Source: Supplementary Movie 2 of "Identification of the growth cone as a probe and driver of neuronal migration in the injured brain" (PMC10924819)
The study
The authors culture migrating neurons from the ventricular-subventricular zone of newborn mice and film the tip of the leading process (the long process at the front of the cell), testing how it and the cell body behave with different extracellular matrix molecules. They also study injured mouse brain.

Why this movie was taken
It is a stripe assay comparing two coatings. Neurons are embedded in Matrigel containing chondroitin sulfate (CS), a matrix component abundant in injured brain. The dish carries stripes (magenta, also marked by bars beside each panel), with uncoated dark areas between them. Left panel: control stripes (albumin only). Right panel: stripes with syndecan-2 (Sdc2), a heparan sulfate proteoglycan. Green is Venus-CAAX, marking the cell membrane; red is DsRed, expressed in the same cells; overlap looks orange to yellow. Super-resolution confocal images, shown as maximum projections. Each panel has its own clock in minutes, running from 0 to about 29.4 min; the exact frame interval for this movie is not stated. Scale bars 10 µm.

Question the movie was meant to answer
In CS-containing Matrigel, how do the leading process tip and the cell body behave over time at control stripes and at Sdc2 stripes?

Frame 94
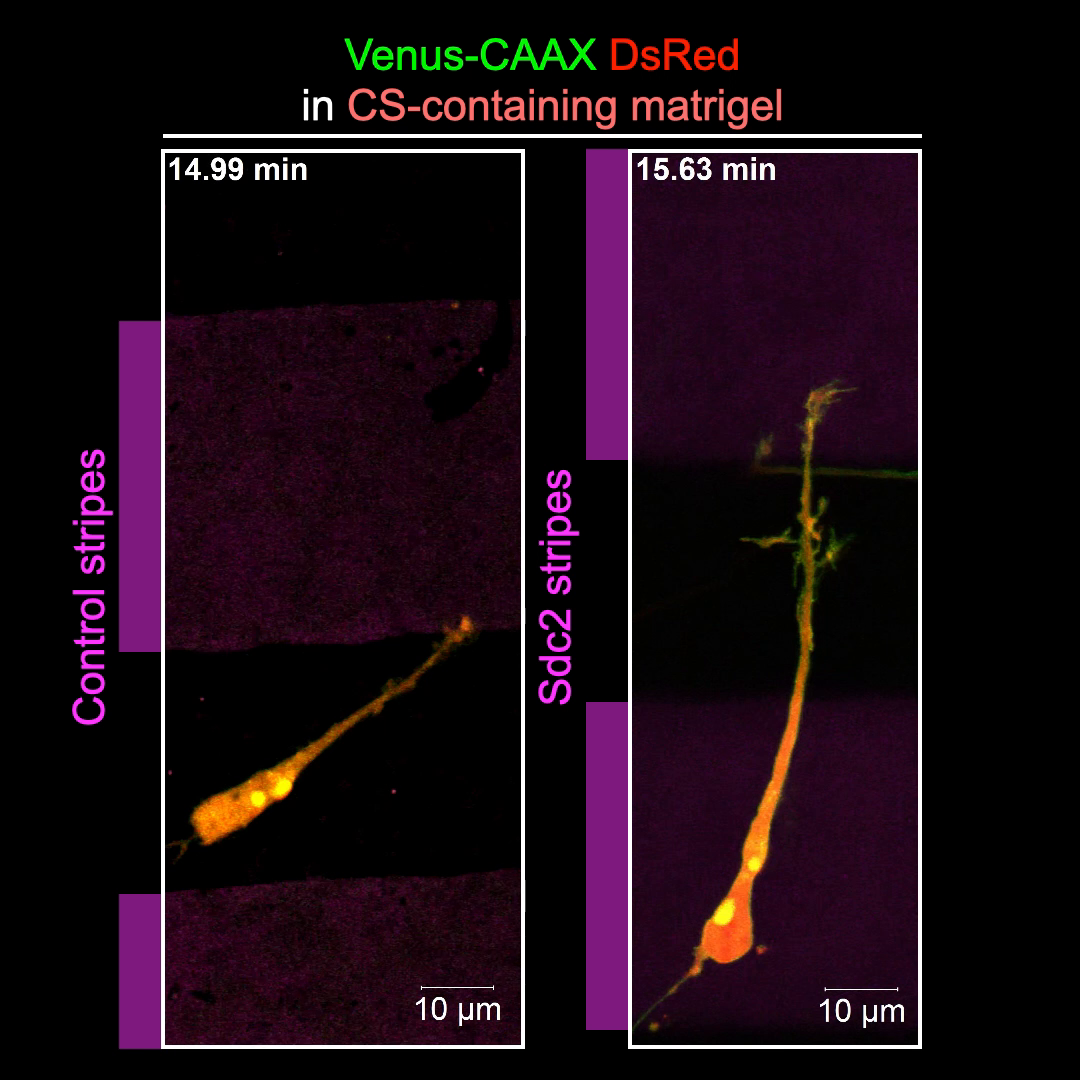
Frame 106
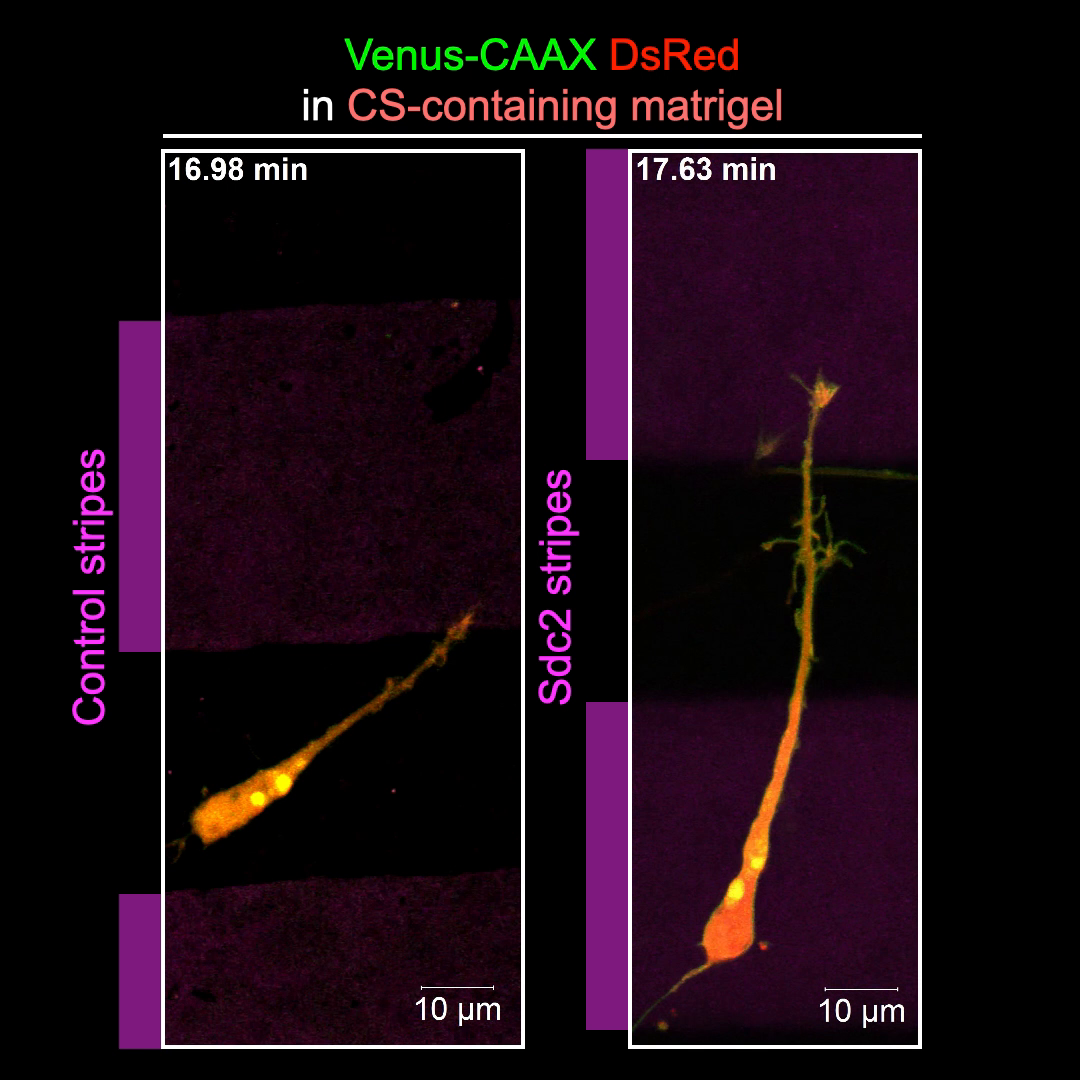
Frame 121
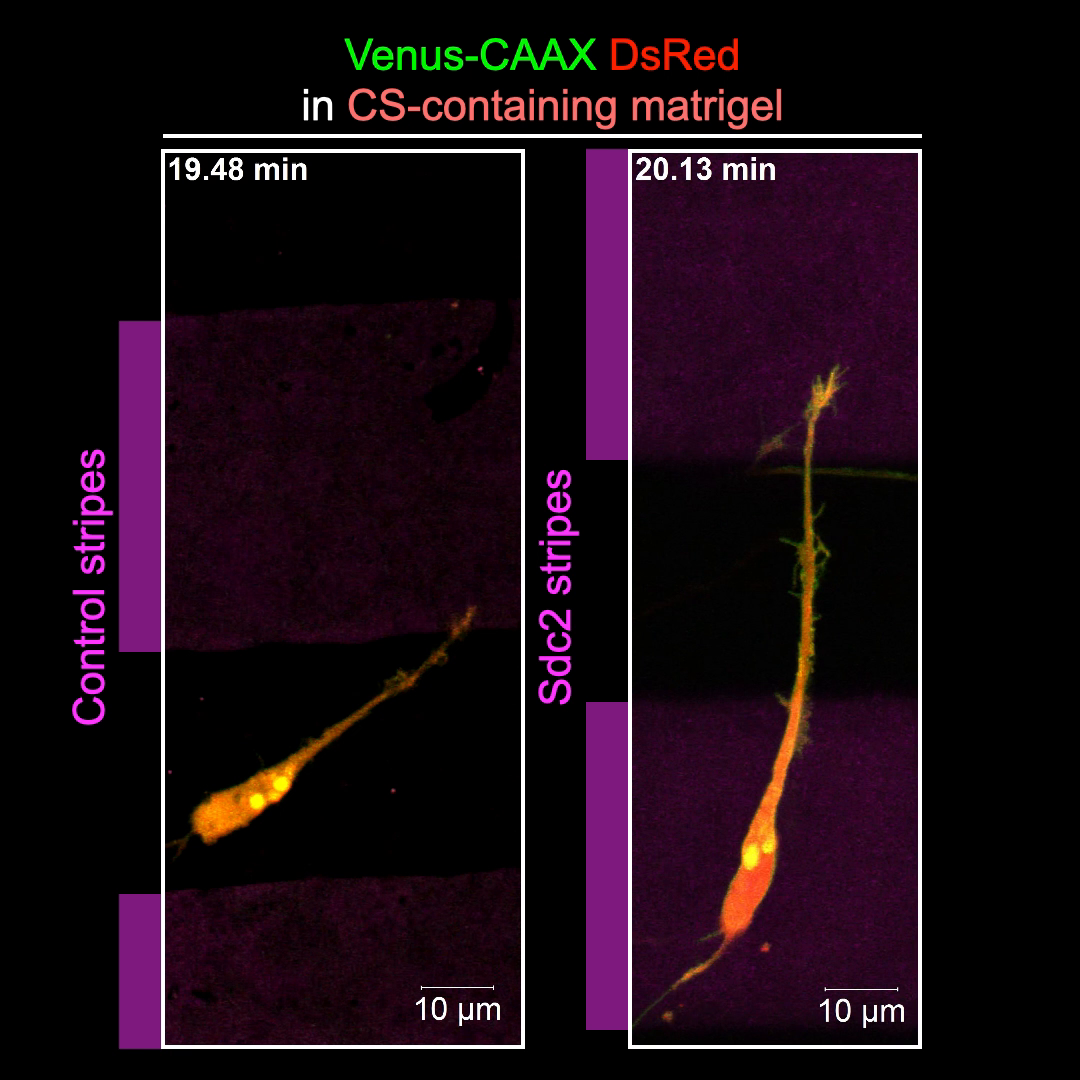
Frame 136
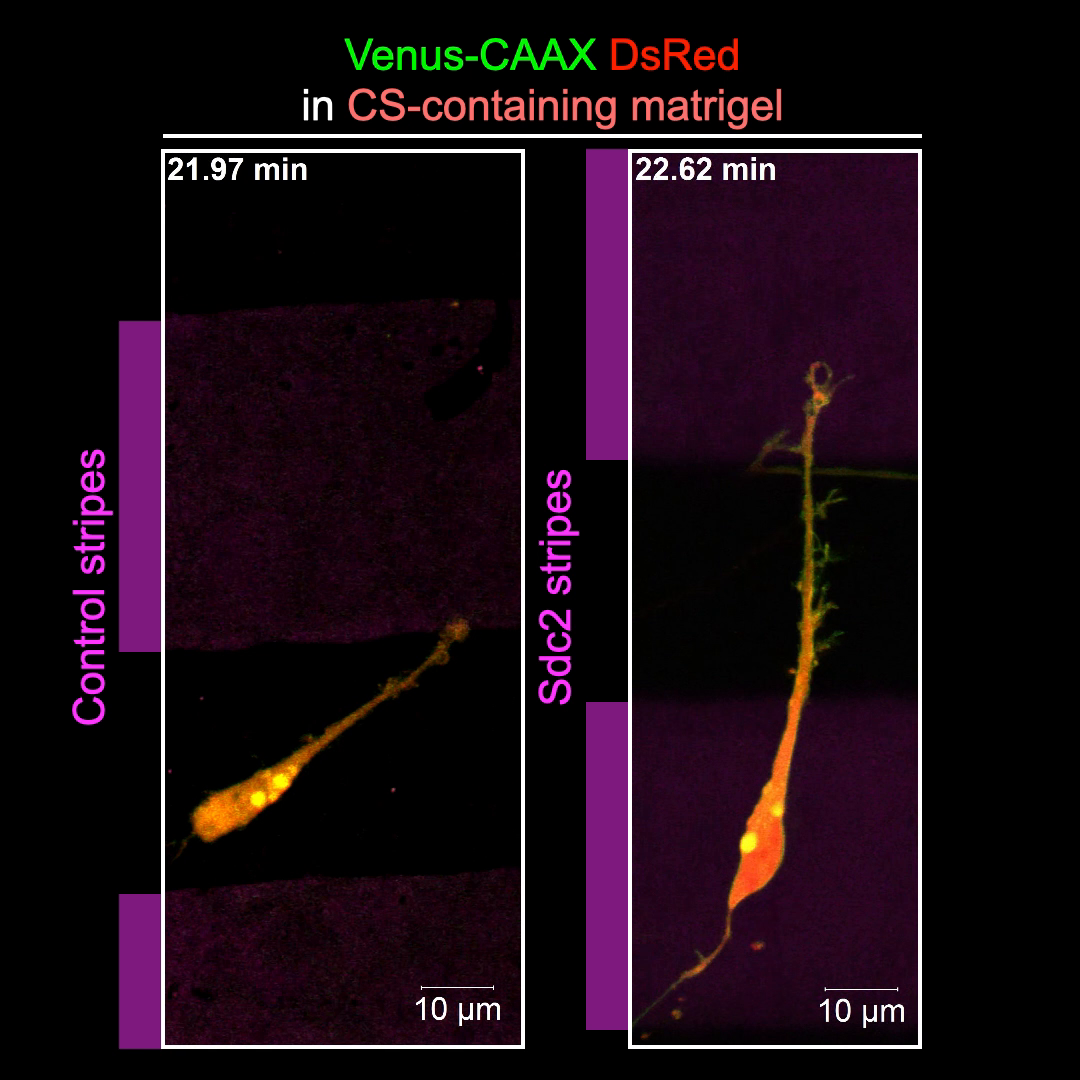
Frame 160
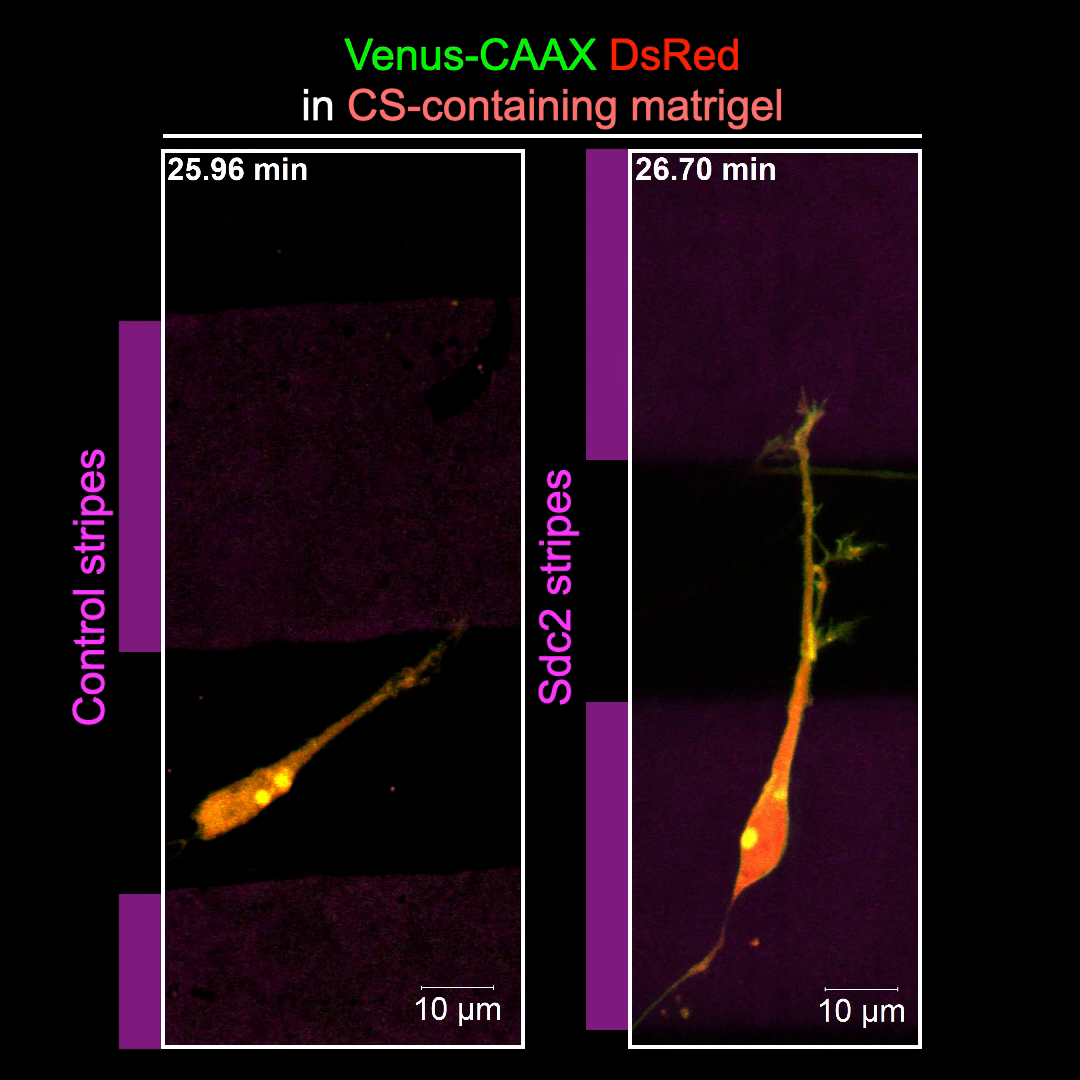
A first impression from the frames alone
A zone of shaft protrusions appears progressively farther from the soma during the somal step, resembling an anterograde actin wave. Seen: small shaft protrusions appear over the soma-side stripe at about 18 to 18.6 min, a fuzzy patch lies near the stripe border by about 19.6 to 20.1 min, spiky protrusions lie just inside the gap at about 21 min, and longer filopodia lie farther out at 22 to 25 min. The tip withdraws at about 23 to 25 min and then re-extends. Known: in cultured hippocampal neurites, growth cone-like actin waves travel outward at a few micrometres per minute, can seed branches, and their arrival is associated with tip growth. Inference: the somal step may launch such a wave, or compressed surplus membrane may be pushed out ahead of the soma. The notes list these protrusions as separate events, not as one moving zone.

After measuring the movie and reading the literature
Protrusions shift outward during one cell-body step
In 1 migrating mouse neuron, as the cell body stepped forward, a patch of small ruffles and spikes on the process ahead of it shifted outward by about 11 µm in 2.5 minutes and then stalled; it resembles actin waves known from other young neurons, but actin was not labelled and two other stepping neurons did not visibly do it.

Migrating newborn neurons extend a leading process and then pull the cell body forward in steps. The first reader suspected that during one step a zone of shaft protrusions travelled outward like an actin wave. What follows rests on 1 event in 1 cell. Actin was not labelled, no inhibitor test of this event exists, and 0 of 2 other stepping neurons in Movie 3 show it by eye.

What is seen: the right panel has 59 distinct images half a minute apart with stable stripe borders. Along the straightened shaft, lateral membrane is sparse until f104, patchy at f107-119, then rises sharply at f122 over the soma-side Sdc2 stripe. Its centre shifts from 3 µm behind the stripe border to 8 µm beyond it by f137 and nearly 10 µm by f149. Peak time is ordered by position (rho -0.83 to -0.89, p 0.0007-0.003, post hoc). The shift coincides with the fastest part of the step, when the soma rear advances about 6 µm (f122-137), and is about twice as fast as the soma centroid. The shaft briefly widens and the tip withdraws about 6 µm.

This resembles growth-cone-like waves in hippocampal neurons, which widen the neurite and draw the growth cone back. But the paper already reports growth-cone collapse in the pause phase, so tip withdrawal is not specific.

Several measurements go against a wave. Inside the stripe, timing is simultaneous. The trailing edge jumps to the stripe border and stays there. Order within the gap alone is marginal (p=0.047, or 0.12 in a longer window). The same statistic reaches +0.84 elsewhere in the movie and -0.66 in a cell with almost no signal. A second detector found the event only weakly. There is no membrane-enriched travelling peak. The outermost filopodia belong to an older fixed site. A flare on the stripe followed by separate protrusion in the gap is a serious rival, and so, less strongly, is pushing by the soma.

The paper's Fig. 2c skips this interval. Fig. 3 and Supplementary Figs 3-5 concern the tip or averages. Nothing read mentions a moving shaft zone. Lateral protrusions of the proximal leading process are known in these cells, and actin waves in other young neurons. The remaining novelty is the setting. Cause and mechanism are untested; an actin reporter across many somal steps would decide.

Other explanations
1) Two substrate zones with different timing (about 0.30): a brief simultaneous flare over the Sdc2 stripe (f122-126), then separate protrusion in the uncoated gap. For: edge pinned at the border, flat timing inside the stripe. Against: some ordering remains within the gap (rho -0.70, p=0.047) and activity at y 650-700 fades as activity at 590-640 rises.
2) Cytoplasm or surplus membrane pushed ahead of the soma (about 0.18). For: locked to the soma burst; DsRed and Venus both rise. Against: the shaft between soma and zone (y 710-760) does not stay widened after f126; the zone outruns the soma; Movie 3 cells with swelling and steps lack a fringe by eye.
3) Independent flickering sites (about 0.07). For: fixed site at y=555, early flickers at 610-660, permissive statistic. Against: ordering, p 0.0007-0.003, post hoc.
4) Drift, focus or frame artefact (about 0.03). Against: stable borders, distinct frames, maximum projection.

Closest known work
Nearest: PMC5741660 (opened): hippocampal actin waves, growth-cone-like, base to tip at 2-3 µm/min, visible with a membrane dye, growth cone retracts 15-20 µm as a wave approaches. Same: look, direction, tip withdrawal. Differs: neurites of non-migrating neurons; waves slower and reach the tip. Left as new: only the setting, one somal step of one migrating neuron.
PMC4805541 (opened): waves widen the neurite and raise its volume; some Rac1-induced waves only partly processive. Differs: multipolar hippocampal neurons, actin labelled.
PMC13538037 (opened): soma-initiated ARP2/3 wave retracts neurites then enters one, also in slices. Differs: unpolarised neurons, no somal step in passages read.
PMC10393276 (opened): cites Sawada 2018 for filopodium-like lateral protrusions on the proximal leading process of migrating newborn neurons. Same cell type and place; no moving front in the passage read. The 2018 paper itself could not be opened, so a report there is not excluded.
PMC11790904 (opened): leading-process extension raises membrane tension and Ca2+ and drives somal translocation; no shaft wave in passages read.
PMC7490296 (opened): review of migration forces; no protrusive wave in passages read.
PMC5372798 (abstract only): actin waves on adhesive stripes.

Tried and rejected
Row-width soma tracking failed and was replaced by an opened-mask soma. Row-width kymographs of Movie 3 are contaminated by box overlays and a scene cut. A thin-structure detector applied to four cells was too insensitive: it saw the main event weakly, gave strong rho in a near-empty cell, and mis-tracked the soma in Movie 1; its negatives are not used. Venus/DsRed shows no clean travelling peak. Linking the y=555 filopodia to the wave was rejected. Drift and frame repetition were rejected.

